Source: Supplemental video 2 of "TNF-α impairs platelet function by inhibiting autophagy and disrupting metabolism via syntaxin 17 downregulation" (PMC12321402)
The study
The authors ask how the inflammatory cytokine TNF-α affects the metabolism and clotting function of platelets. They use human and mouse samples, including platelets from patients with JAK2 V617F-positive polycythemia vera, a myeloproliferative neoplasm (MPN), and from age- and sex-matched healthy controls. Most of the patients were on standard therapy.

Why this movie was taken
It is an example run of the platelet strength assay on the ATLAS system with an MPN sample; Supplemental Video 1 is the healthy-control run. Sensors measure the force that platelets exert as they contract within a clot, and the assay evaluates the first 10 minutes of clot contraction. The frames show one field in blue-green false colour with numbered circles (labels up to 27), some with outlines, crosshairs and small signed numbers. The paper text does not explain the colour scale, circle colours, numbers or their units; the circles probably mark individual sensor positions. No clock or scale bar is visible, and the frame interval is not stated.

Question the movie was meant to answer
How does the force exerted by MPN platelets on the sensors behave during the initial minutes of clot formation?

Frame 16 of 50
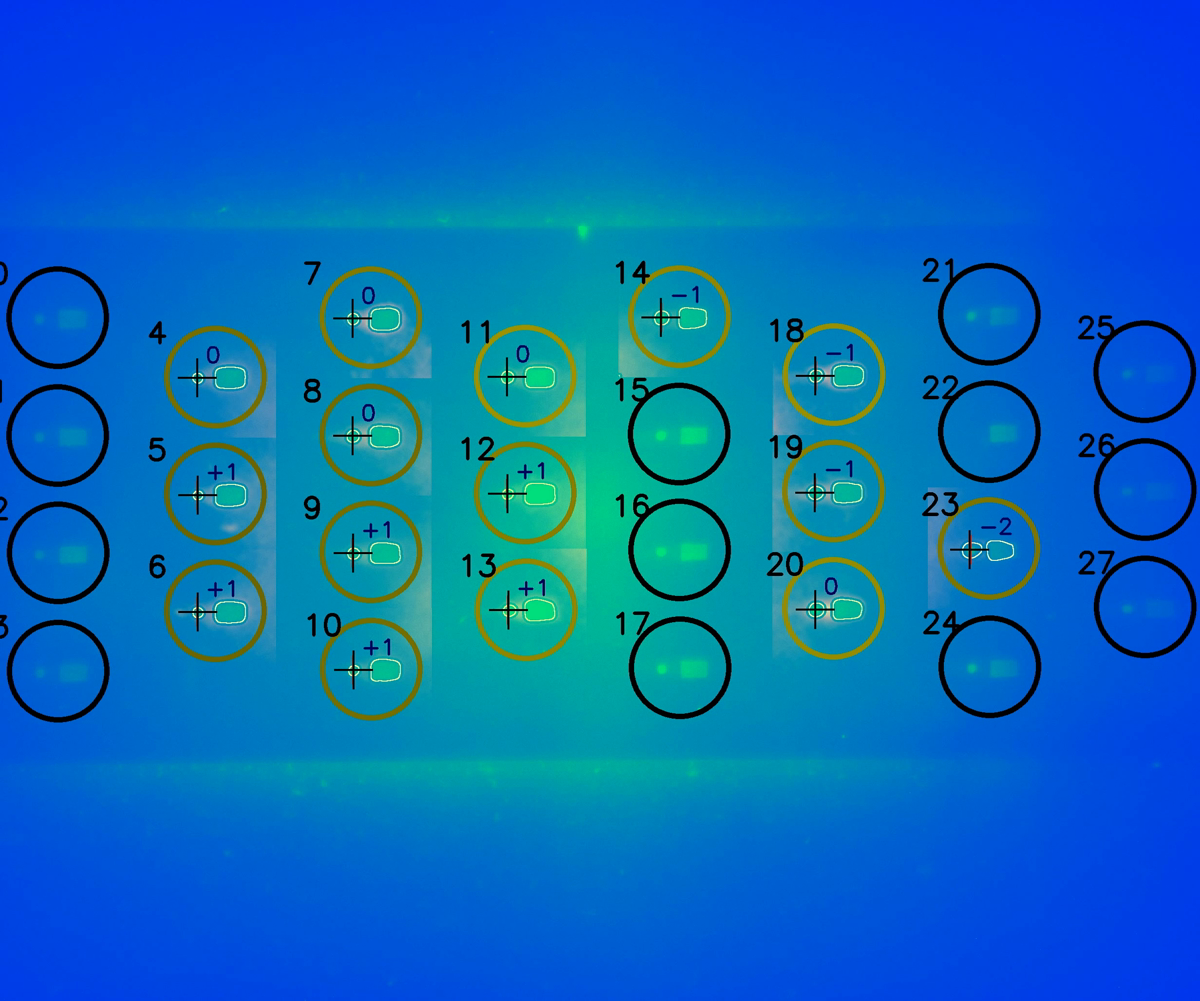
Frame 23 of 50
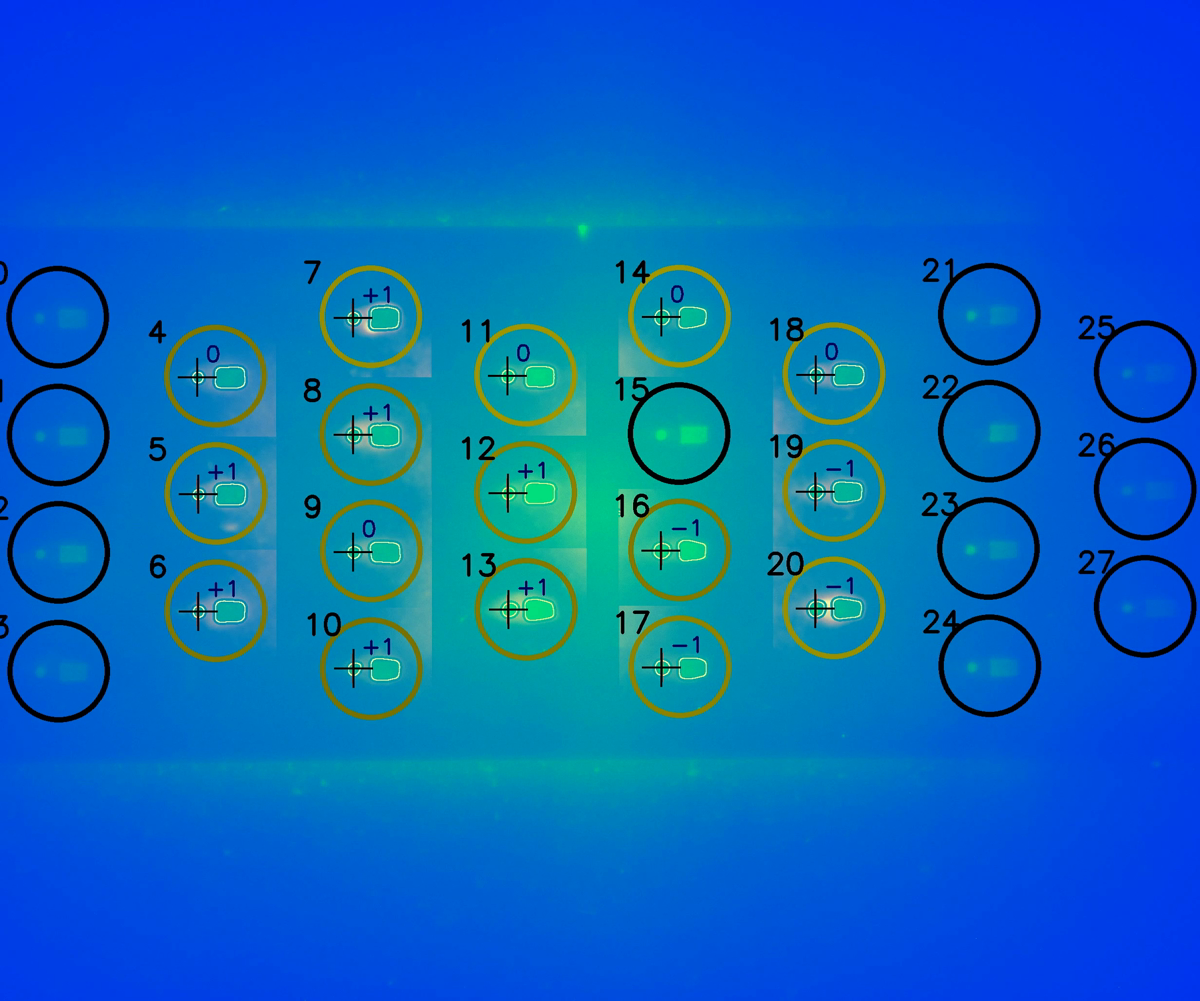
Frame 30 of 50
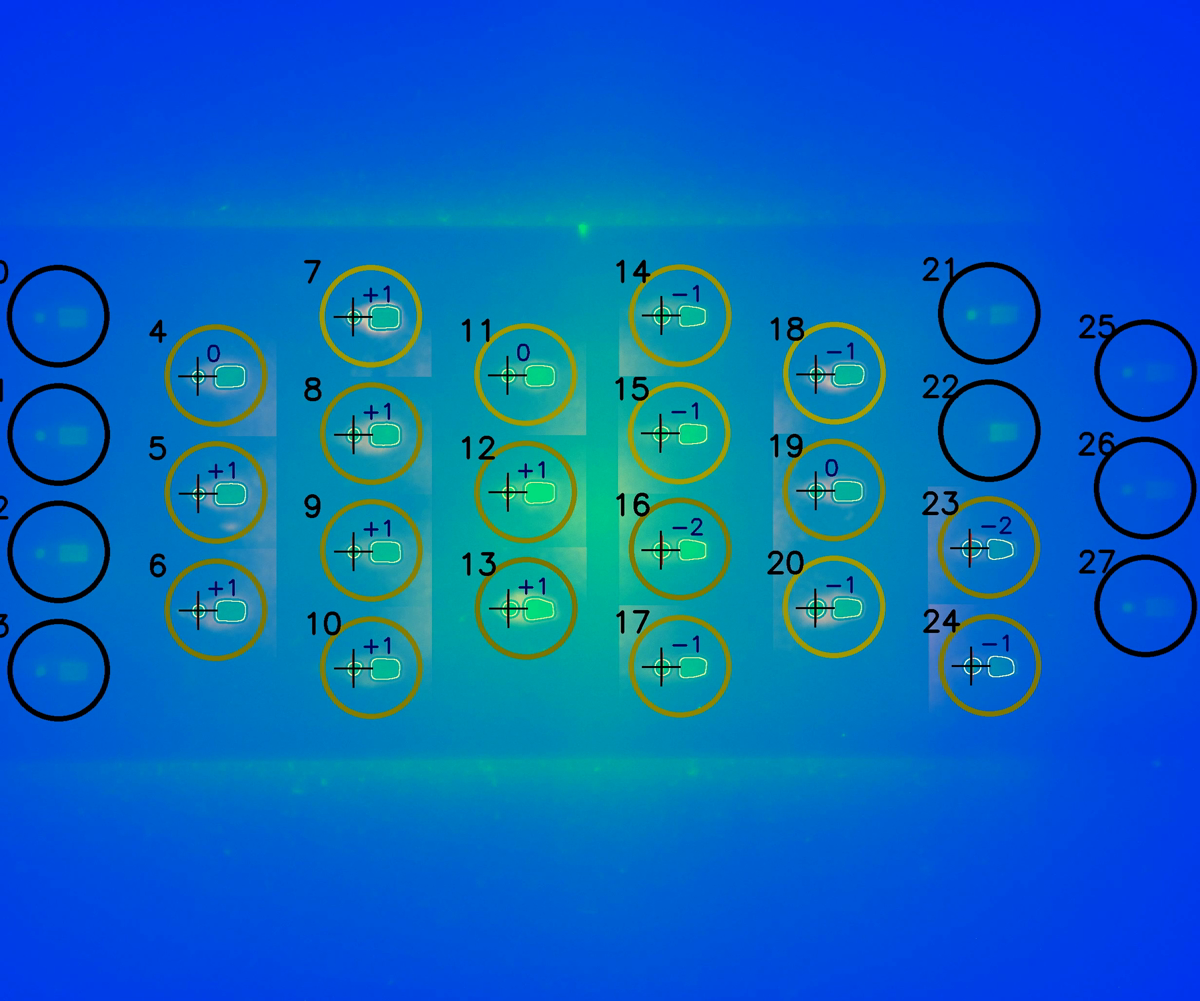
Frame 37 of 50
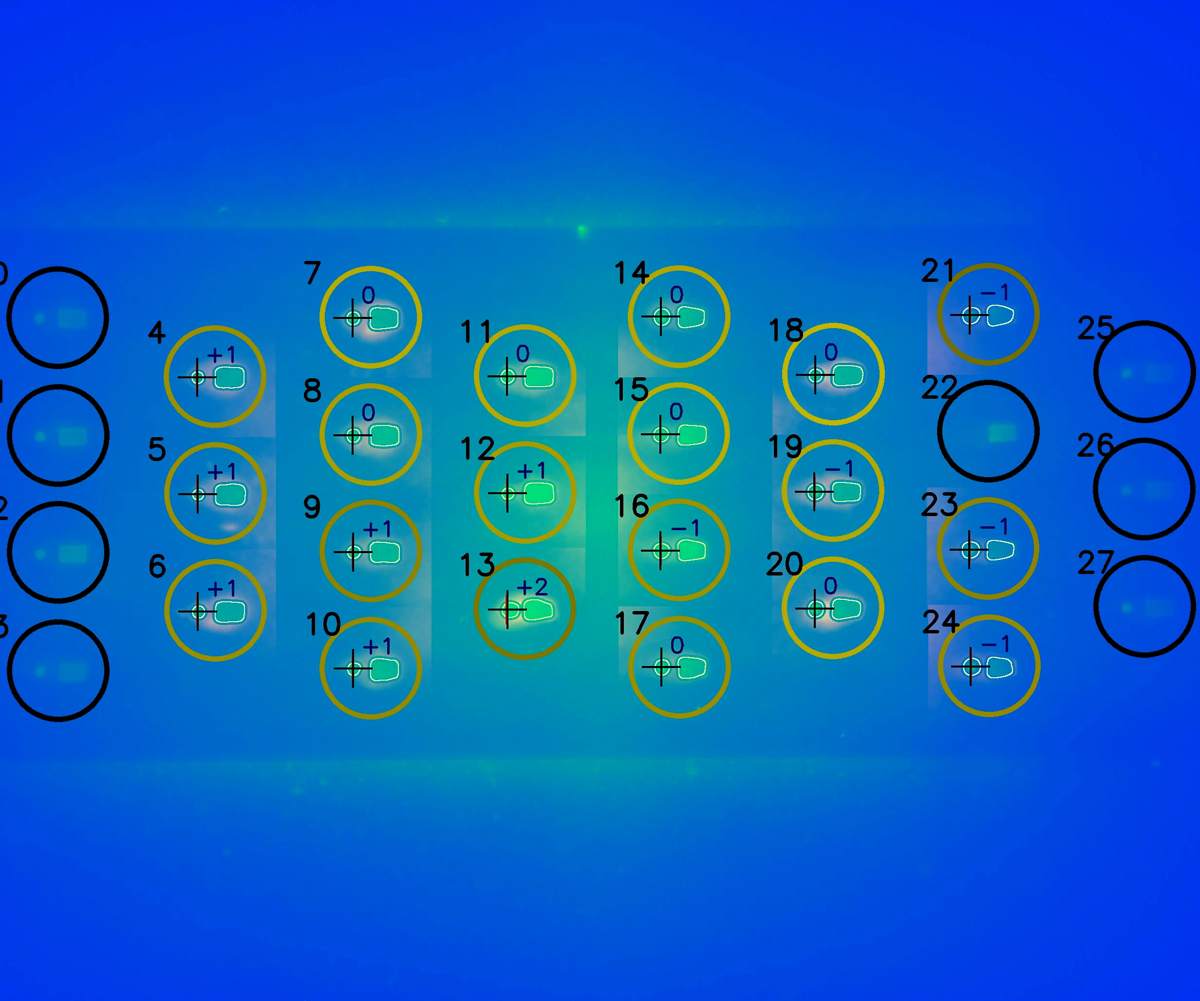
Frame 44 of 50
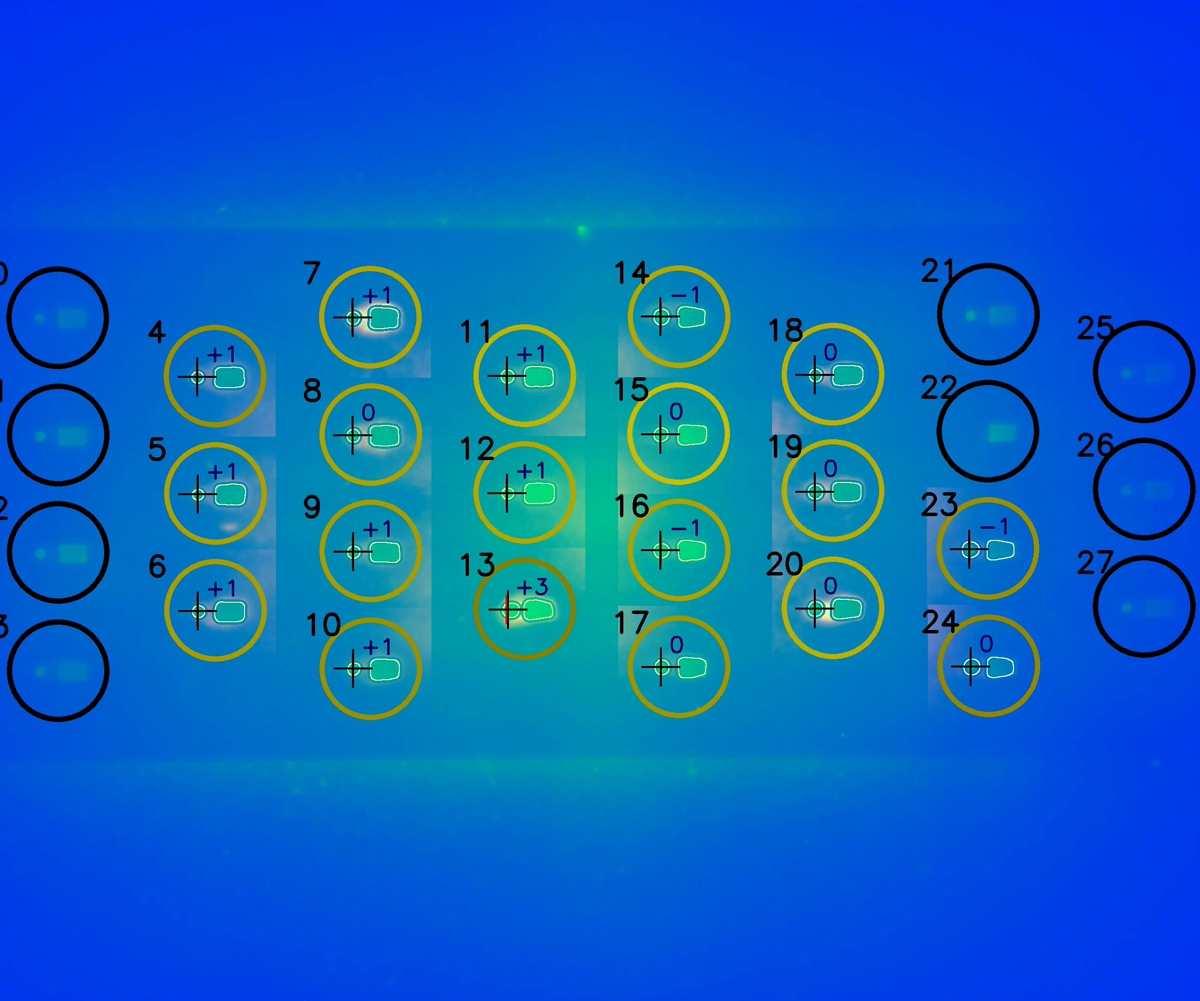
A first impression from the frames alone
Suspected platelet aggregates form without clear post bending, then fade; the one under apparent tension persists. Seen: bright patches build at 7, 8, 18 and 20 while their readings stay within about one unit, and they weaken late in the movie. The patch at 13 stays bright as its reading rises. Known: post bending needs anchored αIIbβ3 links and ATP-driven myosin tension as well as capture. Inference: adhesion and force transmission are uncoupled at most sites, and tension may stabilise an aggregate against flow, so sites that never tension lose their platelets. Reverse causality is possible, because a stable, well-anchored aggregate may simply be the only kind able to pull. The patches are unlabelled.

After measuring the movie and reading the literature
Weakly pulling patient platelet clumps fade together
In one blood sample from a patient with a blood cancer, probable platelet clumps formed on the force sensors, barely pulled on them at 18 of 19 sites readable in the last frame, and then dimmed at all 20 measured sites at about the same time, while in one healthy sample the clumps pulled and mostly stayed bright.

Two limits come first. The test of whether tension protects a clump came out against it, and nothing here can prove that the fading material is platelets or that blood flow was steady.

Platelets passing these sensors stick to a rigid block, bridge to a flexible post and pull it. The first reader saw bright material gather without bending, then fade, and thought sensor 13 kept its clump because it was under tension.

The material is there, in an overlay and more faintly in the underlying picture. It builds from about frame 12 around nearly every tracked sensor. At the end 18 of 19 readable sensors lie within one unit of zero; only 13, at +4, is clearly bent.

The fade is real but collective. All 20 measured sensors lose signal, to a median 67%; 16 of 20 peak within frames 35-37. Sensor 13 falls to 71%. It ranks third to fifth by three measures, and its brightest part holds 90%, which could be compaction. Across sensors, retention does not follow the printed reading (rho 0.39, P 0.10; 0.32 without 13), nor in the control (rho -0.03); the control's sensor 7, bent to +4, faded most there. Tension-dependent protection is therefore not established.

The fade is not simple dimming: in the underlying picture 15 of 15 testable sensors fall, to a median 44%, while blocks hold 96%. It is not purely the overlay's scaling. A change in flow remains possible: background brightness drops just before the common peak, and the flow proxy I tried was inconclusive.

The control run is the useful contrast. Patches there also appear before bending, at sensors 7 and 8. Posts then bend almost everywhere. At the same number of frames after its own peak, 3 of 20 control sensors are below 90%, against 19 of 20 in MPN. The two sets overlap, each comes from one donor, and the frame intervals are unknown.

The paper reports the force side: lower, earlier peak and more force lysis in MPN, called unstable thrombi. It does not measure the material on the sensors in anything I opened. Its chloroquine plot complicates a simple link between weak pulling and instability. The assay's inventors already showed that clumps form before pulling and that blocked myosin lowers force yet enlarges clumps; links between myosin and thrombus stability are also known.

What remains new is narrow: one run in which clumps fade together. Labelled platelets, recorded flow and repeated donors are needed to show whether material was lost.

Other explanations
1. Tension stabilises an aggregate (first reader), about 8%. For: 13, the only bent MPN sensor, ranks 3rd-5th. Against: 13 still loses 29%; retention does not follow the printed reading in MPN (rho 0.39, P 0.10, n 19; without 13 rho 0.32, P 0.20, n 18) or in the control (rho -0.03, P 0.89, n 20); control sensor 7, bent to +4, lost the most there (0.69). Control retention varies little, so that test is weak.
2. Run-wide event (flow, pressure, blood column), about 30%. For: common peak at frames 35-37, just after background falls from 151 to 144. Against: blocks keep contrast; the control has a similar background fall without a fade; no change in background motion or texture at frame 36, although that proxy was not validated and cannot exclude a flow change.
3. Display scaling as sole cause, about 7%. For: box-corner overlay runs opposite to the patches (rho -0.83 and -0.85). Against: the base channel fades too.
4. Compaction. For: at 13 the total falls to 0.71 but peak brightness only to 0.90. Against: elsewhere both mostly fall together.
5. Medication. Aspirin lowers force and aggregate size in the assay paper; the donor's treatment is not given. It could act through the main explanation.

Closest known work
Nearest opened paper: PMC6416331 (Ting 2019, the assay paper, read in passages). Same: aggregates start on the block, then connect to and bend the post; blebbistatin lowers force but enlarges aggregates, so capture without force is known. Left as new: in one MPN run, 20 of 20 patches fade almost together, against one control run that does not; the passages read do not report this.
PMC10877441 (opened in passages): partial myosin IIA inhibition spares VWF adhesion and reduces traction, and it cites work where myosin loss gives unstable thrombi and embolisation. Differs: no block-and-post array, no MPN.
PMC12321402 (source, opened): reports low force and force lysis, not the aggregate signal.
PMC6499828 and PMC8745592 (abstracts only): thrombus formation with mechanics under shear; Syk in aggregate stability at high shear.

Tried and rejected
- Tension protecting aggregates: retention against printed readings, no significant relation in either movie.
- Automated post tracking: correlations not significant (rho 0.28 and -0.18), and not counted either way because it gave offsets near 10 px where the reading was about 1.
- My earlier count of 14 of 20 peaking at frame 36 was wrong; it is 12 of 20, and 16 of 20 at 35-37.
- Global dimming or defocus: rejected by block contrast. Overlay-only artefact: rejected by the base channel.
- Flow proxy from background motion and texture: no change at frame 36, inconclusive.
- A check returned no output. Between-movie P values are not used: each movie is one donor.
- Base-channel contrast falls at seven untracked sensors too (5.0 to 3.2; control 6.5 to 6.1), supporting a real signal but also a run-wide cause.

